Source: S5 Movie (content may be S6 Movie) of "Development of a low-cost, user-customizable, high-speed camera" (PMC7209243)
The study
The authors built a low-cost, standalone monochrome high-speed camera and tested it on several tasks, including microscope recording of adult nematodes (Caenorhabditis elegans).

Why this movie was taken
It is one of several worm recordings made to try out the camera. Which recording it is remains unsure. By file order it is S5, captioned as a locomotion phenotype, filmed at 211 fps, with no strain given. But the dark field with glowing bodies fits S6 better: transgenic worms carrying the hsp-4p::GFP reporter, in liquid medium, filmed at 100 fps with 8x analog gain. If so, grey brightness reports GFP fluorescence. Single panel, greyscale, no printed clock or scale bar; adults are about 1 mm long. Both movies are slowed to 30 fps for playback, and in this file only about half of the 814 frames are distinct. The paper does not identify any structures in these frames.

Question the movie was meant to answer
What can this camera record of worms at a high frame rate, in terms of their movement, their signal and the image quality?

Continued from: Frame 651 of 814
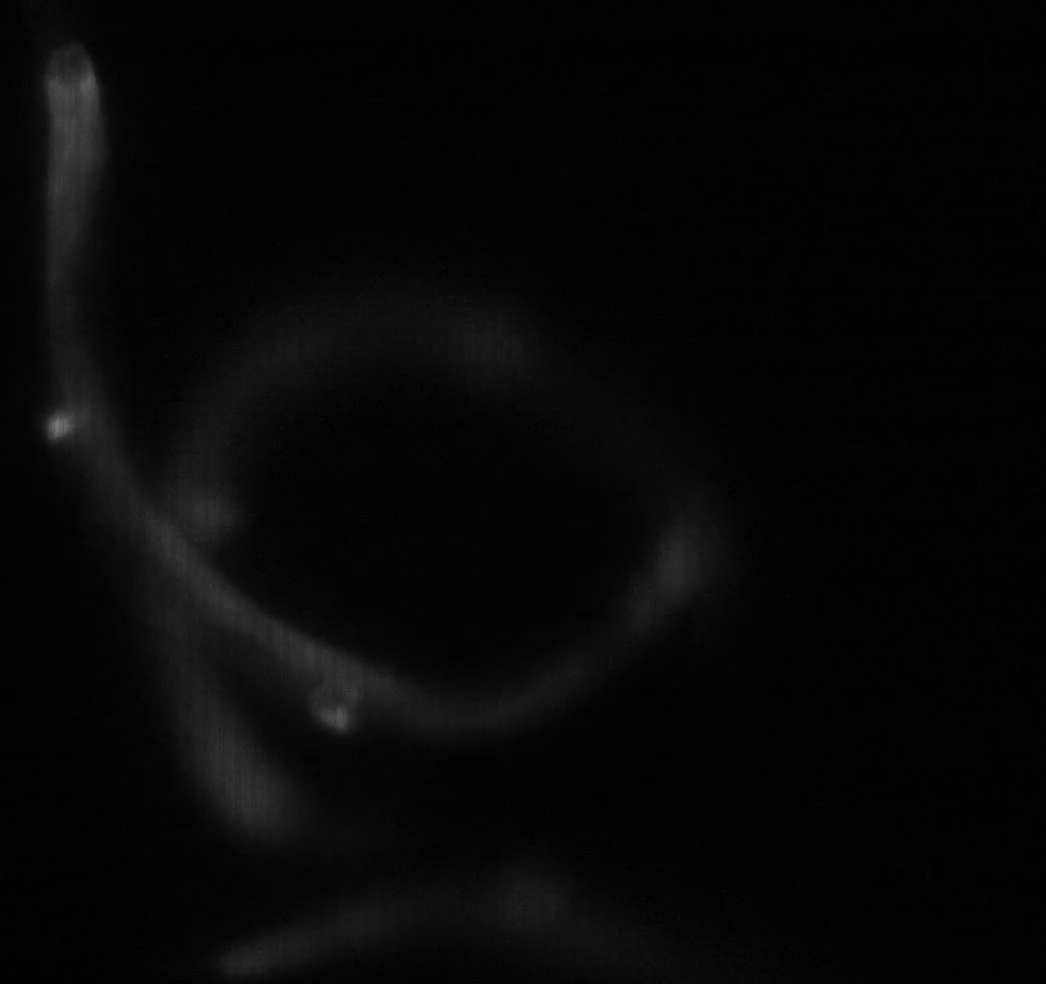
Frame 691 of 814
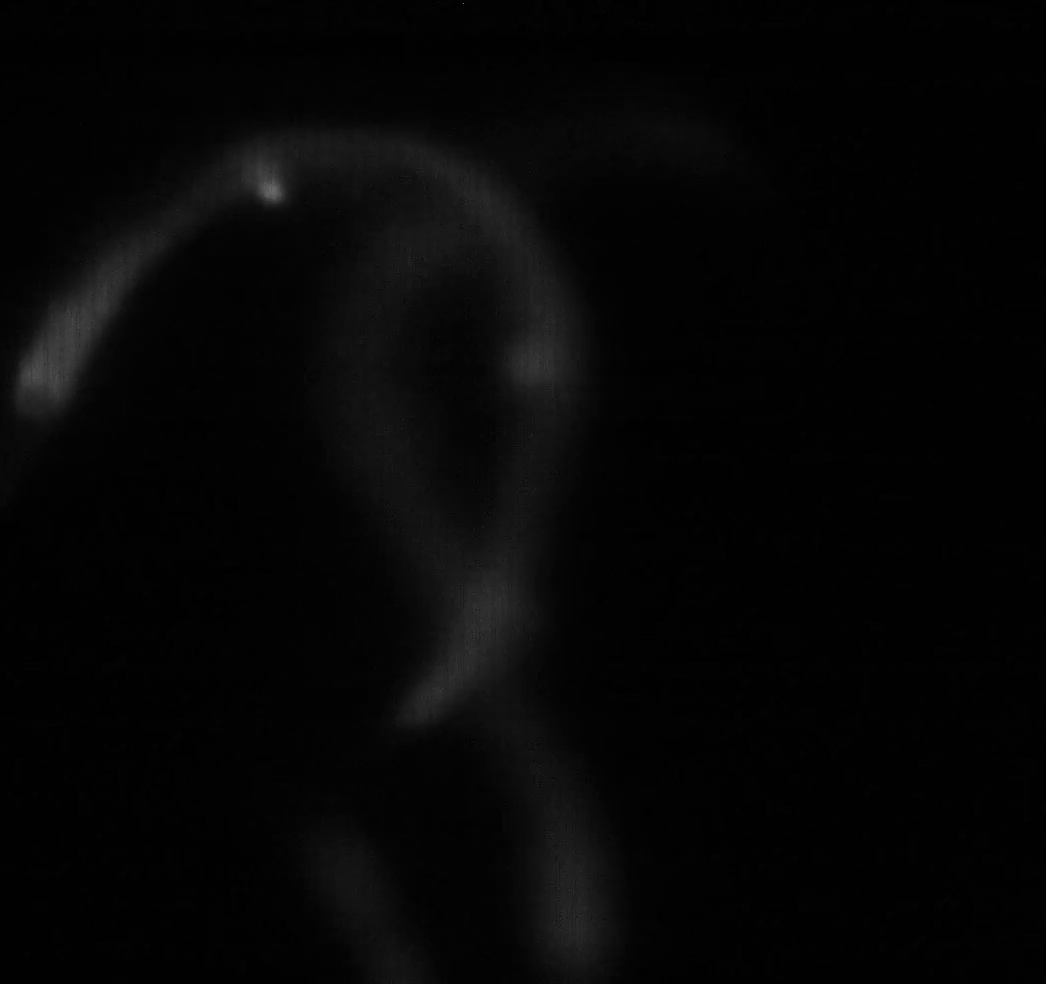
The sharp worm drives a full half-stroke from head to tail. Its front swings first into an arch with the spotted flank inside, while the tail keeps the opposite bend and makes an S. The front then nearly stops changing as the tail straightens and finally hooks the same way, leaving the whole body arched. Spotted-flank muscle has presumably shortened in that head-to-tail order. The stroke takes about 20 distinct frames, 0.2 s at 100 fps, which fits this animal's 0.4 s cycle.

The crossing worm holds its inward arch for most of the interval, then opens it from the front: its head sweeps past the sharp worm's tail and extends onward. It starts an outward stroke as its neighbour finishes an inward one, again favouring separate rhythms. The crossing glows where the bodies overlap, without needing new GFP.

The sharp worm's front spot now shows a bright point on a dimmer base, resembling the rear pocket and modestly favouring paired spermathecae.

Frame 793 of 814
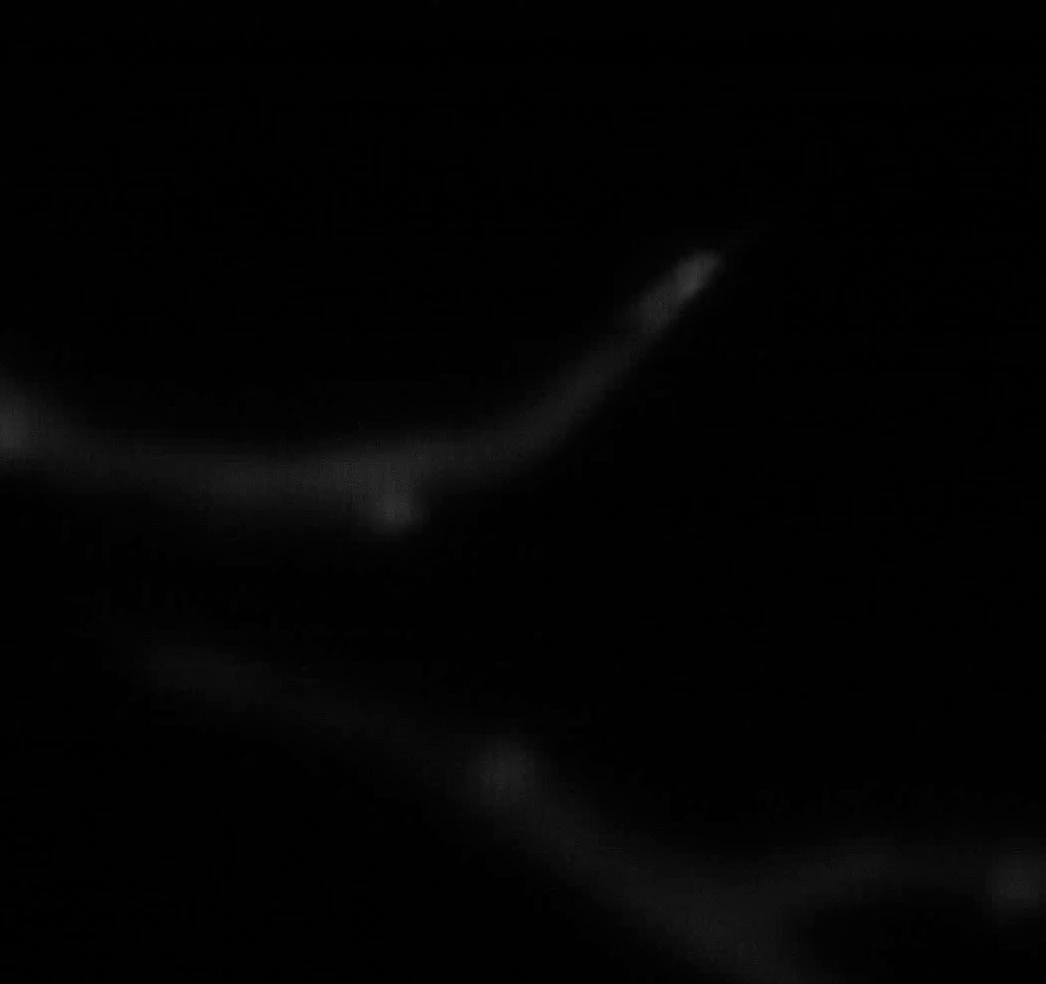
The sharp worm swims out of the group head-first, running through a little more than one cycle. Its front has already turned away from the spotted flank while the rear is still straight; the body then closes into a U with that flank outside. The front straightens next while the tail stays hooked, the bend reverses into an arch, and it ends bowed outward again. Spotted-flank muscle has presumably relaxed, shortened and relaxed in head-to-tail order. Similar arches and U's return about 34 distinct frames apart, near this animal's earlier 0.4 s cycle at 100 fps.

The rear spot loses ground early but then moves steadily headward, carrying the head out of view. The crossing worm meanwhile slips the other way, its slender tail swinging across behind it. Two animals leaving in opposite directions argues against stage drift or uniform flow and favours thrust from the waves.

The sharp worm's final dimming comes with blurring of its spots, so it reflects defocus rather than lost GFP. The rear glow still stops just short of the tail tip, again fitting intestine.

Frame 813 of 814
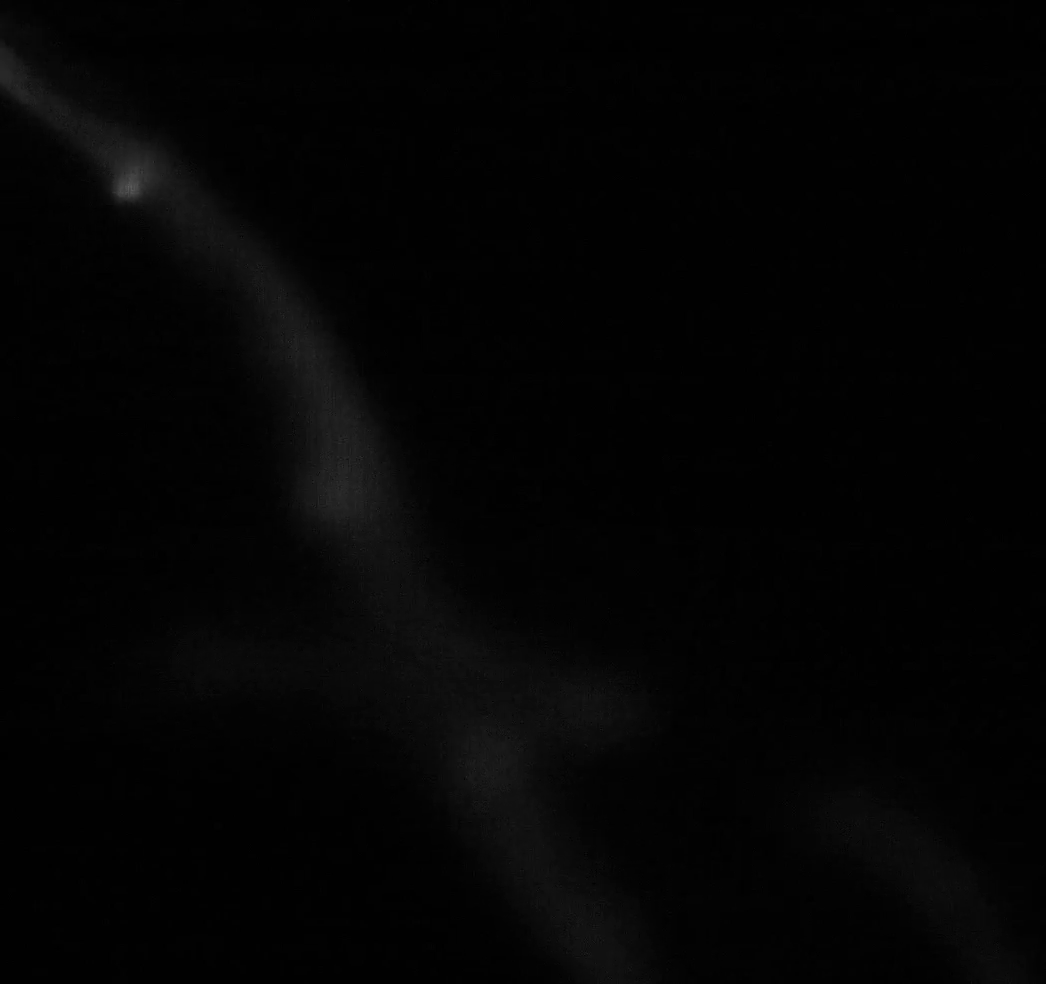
The sharp worm sends a new bend toward its spotted flank, backward from the head, as the movie ends. Its midbody bow, with the spotted flank outside, tightens slightly and then straightens from the front spot backward. By the end the body between the spots arches with that flank inside, while the tail keeps the old bend, making an S with the inflection near the rear spot. Spotted-flank muscle is presumably shortening in the midbody but still relaxed in the tail. The change begins slowly and quickens past midway, with the tail swinging rapidly across its neighbour. About 10 distinct frames, 0.1 s at 100 fps, fits part of this animal's roughly 0.2 s half-stroke.

The front spot sharpens to a compact bright point while the tail blurs, so the animal probably tilts through focus; GFP levels need not have changed.

The blurred crossing worm curls its tail away from its spotted flank, and another slips out of view tail last, consistent with forward swimming.

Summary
Several adult *C. elegans* swim by sending bends from head to tail. Known circuitry alternates dorsal and ventral muscle, and bend sensing helps pass each wave backward. At 100 fps the roughly 407 distinct frames span about 4 s if each is one exposure, or about 8 s if repeats replaced lost frames.

The first in-focus worm reverses its bend by frame 49 and repeats it for four cycles to about frame 484. Its tail turns toward the spotted flank every 53 to 65 distinct frames (0.53-0.65 s on the shorter reading). Its half-strokes are unequal: the tail stays bent toward that flank for about 33 to 47 distinct frames but away for only 15 to 20. It leaves head-first around frame 549. A sharper neighbour then cycles in about 40 distinct frames with nearly equal halves, and swims head-first out of the group by frame 793 while another worm leaves the opposite way. It is starting a new bend at frame 813.

Neighbours keep shifting phase, so their rhythms are probably separate. Glow marks probable intestine at both ends and paired spots, probably spermathecae. Its changes follow overlap and focus, with no evidence of changing gene expression.

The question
Partly. The camera clearly resolves movement: an S at frames 77, 127 and 691 and a C at frame 265 show bends passing along the body, with some 35-65 distinct samples per cycle. Frames 651-793 show forward swimming.

The swim rate cannot identify the recording. In the authors' 211 fps thrashing movie, whose file is equally long, one cycle takes about 117 file frames. That is a usual 1.8 Hz only if every file frame counts as a capture, so the timing here is uncertain by a factor of two. Better evidence is that the file numbered S6, captioned as GFP worms in liquid, shows bright-field worms without fluorescence. The two files were therefore probably swapped, making this the hsp-4p::GFP recording, though the strain cannot be verified from the frames.

The camera also records weak signal well enough to locate paired spots and gut-like glow when in focus (frames 173 and 265). Blur, overlap and dimness (frames 549 and 813) prevent reliable tracking or quantification of GFP, and no control separates reporter from autofluorescence.

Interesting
First, the paired spots recur in several worms (frames 1, 265 and 549) and sometimes look like pockets. They could be spermathecae with basal ER chaperone expression, perhaps because these cells secrete or stretch. I am moderately confident about the anatomy, less about the cause. Confocal imaging with a spermathecal marker, a reporter-free control and *ire-1* or *xbp-1* RNAi would test this.

Second, the first worm bent toward its spotted flank about twice as long as away in every measured cycle, while the sharper worm did not and cycled faster. If the spots and midway speck mark the ventral side, this would be a ventral bias. Turning, crowding, body roll or individual variation could also explain it. The asymmetry is clear, its cause is not; recordings of single worms with timestamps and a ventral marker would separate these.

Third, neighbours lag (frames 77-127), then briefly match (frame 265). Separate rhythms are more likely than coupling, but a few cycles cannot exclude weak influence through fluid or contact. Measuring phase differences against spacing over many cycles would test it.

